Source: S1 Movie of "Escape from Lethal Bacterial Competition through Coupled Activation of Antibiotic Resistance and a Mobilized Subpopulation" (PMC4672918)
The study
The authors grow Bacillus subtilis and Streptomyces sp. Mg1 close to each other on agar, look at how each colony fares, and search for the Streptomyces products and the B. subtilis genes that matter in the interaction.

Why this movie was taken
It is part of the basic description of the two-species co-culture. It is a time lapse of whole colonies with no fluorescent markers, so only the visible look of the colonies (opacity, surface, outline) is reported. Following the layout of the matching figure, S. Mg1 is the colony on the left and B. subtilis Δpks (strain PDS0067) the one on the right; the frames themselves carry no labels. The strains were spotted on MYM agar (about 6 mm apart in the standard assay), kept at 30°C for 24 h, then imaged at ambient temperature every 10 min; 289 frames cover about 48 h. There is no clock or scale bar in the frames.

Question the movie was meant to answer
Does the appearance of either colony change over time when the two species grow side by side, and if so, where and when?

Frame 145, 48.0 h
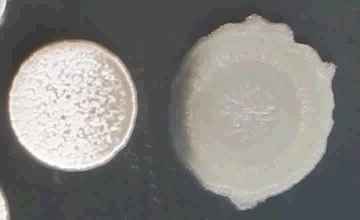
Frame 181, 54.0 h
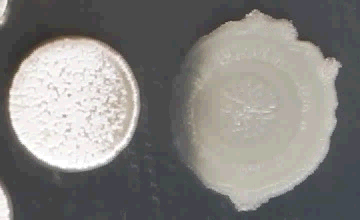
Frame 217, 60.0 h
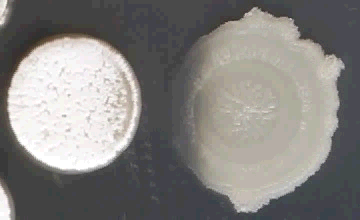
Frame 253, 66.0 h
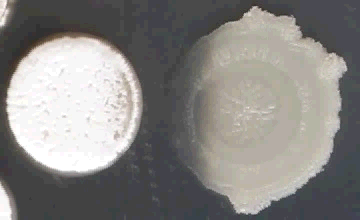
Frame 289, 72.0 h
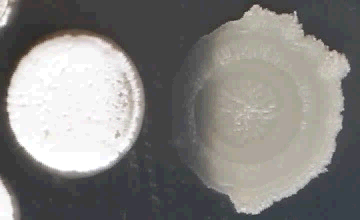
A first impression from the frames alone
Ridge ring stays standing while the colony clears on both sides of it. By 60 h the facing ridges form a thin pale arc between two translucent zones, and the arc is still in place at 72 h. A front that removed everything alike would have erased it. Inference: the ridges may be matrix-rich debris, dense spores, or surviving cells sheltered by matrix. If cells survive there, biofilm architecture creates a refuge within a lethal zone. Greater initial thickness or glare from relief could also keep it visible.

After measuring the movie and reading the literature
Old colony ridge outlasts clearing, but greatly faded
In one filmed colony, as Bacillus turns see-through next to an antibiotic-producing Streptomyces, a ring of ridges that was there before the attack loses about two thirds of its brightness yet remains as a faint line between clearer zones; what the line is made of, and whether anything in it is alive, was not tested.

The cause of this pattern cannot be tested from the movie: no viable counts, spore counts or height maps exist, and there is one colony. What follows separates what is seen from what is inferred.

Seen: when B. subtilis grows beside S. Mg1, its facing side turns translucent, and a ring of small ridges stays visible as a pale line. The camera is steady. The line's rise over the ground inside it nearly vanishes while the front crosses (1-2 grey levels, 44-52 h), then grows to 9 levels by 72 h. It is present in 3 of 7 arc sectors at 54 h, 6 of 7 at 60 h and 7 of 7 at 71 h. At the end the ridge keeps 32% of its starting brightness, against 25% inside and 14% outside, highest in 6 of 7 sectors and tied in one. The paper's own 72 h photograph shows the arc.

The ridge is not spared. It is part of a ring present before clearing, loses two thirds of its brightness and is still fading. Half-loss comes at about 47, 58 and 59 h for outside, ridge and inside, so it does not clearly delay the front.

Would a front acting alike everywhere erase the ring, as the first reader argued? A model in which the ridge is thinned no less than the ground inside it fits the averaged ridge at 54-60 h. Repeated by sector, it is exceeded in 1 of 7 at 54 h but 6 of 7 at 71 h, by 5-8 levels on average. That late result counts against starting brightness alone. It does not establish a refuge: an opaque colony hides how much thicker a ridge is, and relief adds glare.

Stills help a little. Another colony of this strain has ridges in its half-cleared side. Rings also stand in cleared sides of at least 4 of 6 enlarged ΔyfiJK colonies and about 2 of 4 ΔyfiLMN colonies, which lack the resistance system or its transporter. So acquired resistance is not needed for relief to remain. The flat ΔepsH colony clears without a ridge, but had none to leave.

For a living refuge stand the late excess, the slower late loss, pale lumps in the cleared zone of ΔsinR and an analogy: EPS-dependent structure protects B. subtilis from daptomycin (PMC12714748). Against it, no growth appears on the ridge to 72 h, and resistant colonies are scattered or along the front, not in a ring.

I favour a thicker, raised ridge leaving more residue and glare (about 70%, inferred). The paper displays the arc without comment; only its time course is added here.

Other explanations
(1) Living refuge in the ridge, about 9%. For: late excess in 6 of 7 sectors and slower late loss; rings in stills can look beige and solid, e.g. ΔyfiLMN yfiJK-T83I; EPS-dependent structure raises survival with daptomycin in PMC12714748. Against: brightness only falls, no growing focus on the ridge to 72 h, ridge texture flat from 48 h; ΔsinR, a matrix overproducer, still lyses, and epsH is not needed for resistance of the yfiJ mutant, though ΔsinR keeps pale lumps in its cleared zone, which speaks partly the other way; resistant small colonies are scattered or along the front, not in a ring. No viability test exists. (2) Dense spores, about 10%: untested; fits a slowly fading opaque residue. (3) Glare from relief with no extra material, about 6% as sole cause: ridge texture rose 2.7 to 5.8, far uncleared ring 3.2 to 4.1; but agar texture rose too, 2.0 to 5.5, so part of that rise may be codec or nearby change. (4) Codec, exposure or model artefact, about 5%: blocks are visible and agar falls from 85 to 66, yet the arc is in 7 of 7 sectors late and in the paper's own still.

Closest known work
Nearest is the source itself, PMC4672918 (opened by passages): same colony, lysis, matrix degradation, resistant small colonies, matrix morphology not the cause of resistance; the ridge is pictured in Fig 1a but not discussed. Nearest outside paper, PMC12714748 (opened, passages): EPS-dependent structure gives B. subtilis biofilms about 3-log better survival with daptomycin, with locally dense clusters; same idea of structural shelter, but a single drug, viability measured, no competitor and no ring. PMC5821984 (opened, passages): Streptomyces-induced B. subtilis migration, mentions lysis by S. Mg1, no ridge. PMC6478825 (abstract listing only, not opened): matrix protects B. subtilis colonies from Pseudomonas. Left as new: only the time course in this one colony (ridge fades to 32% and outlasts its flanks). Source references 29-31 did not come up in my searches and were not read, so earlier description is possible.

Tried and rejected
Whole-circle polar fit locked onto the colony edge; replaced by a ridge trace. Colony-patch phase correlation gave false shifts. Tracking single ridges by high-pass correlation failed, equally on the uncleared far ring. Refuge by delayed clearing: ridge half-loss falls between outside and inside on average and is later than inside in only 2 of 7 sectors. My own first statement, that starting brightness accounts for most of the ridge, was narrowed: it holds at 54 h but not at 71 h, by sector. Six searches found no report of a ridge left in a lysed zone; a seventh, on linearmycins and biofilm, led to PMC12714748.

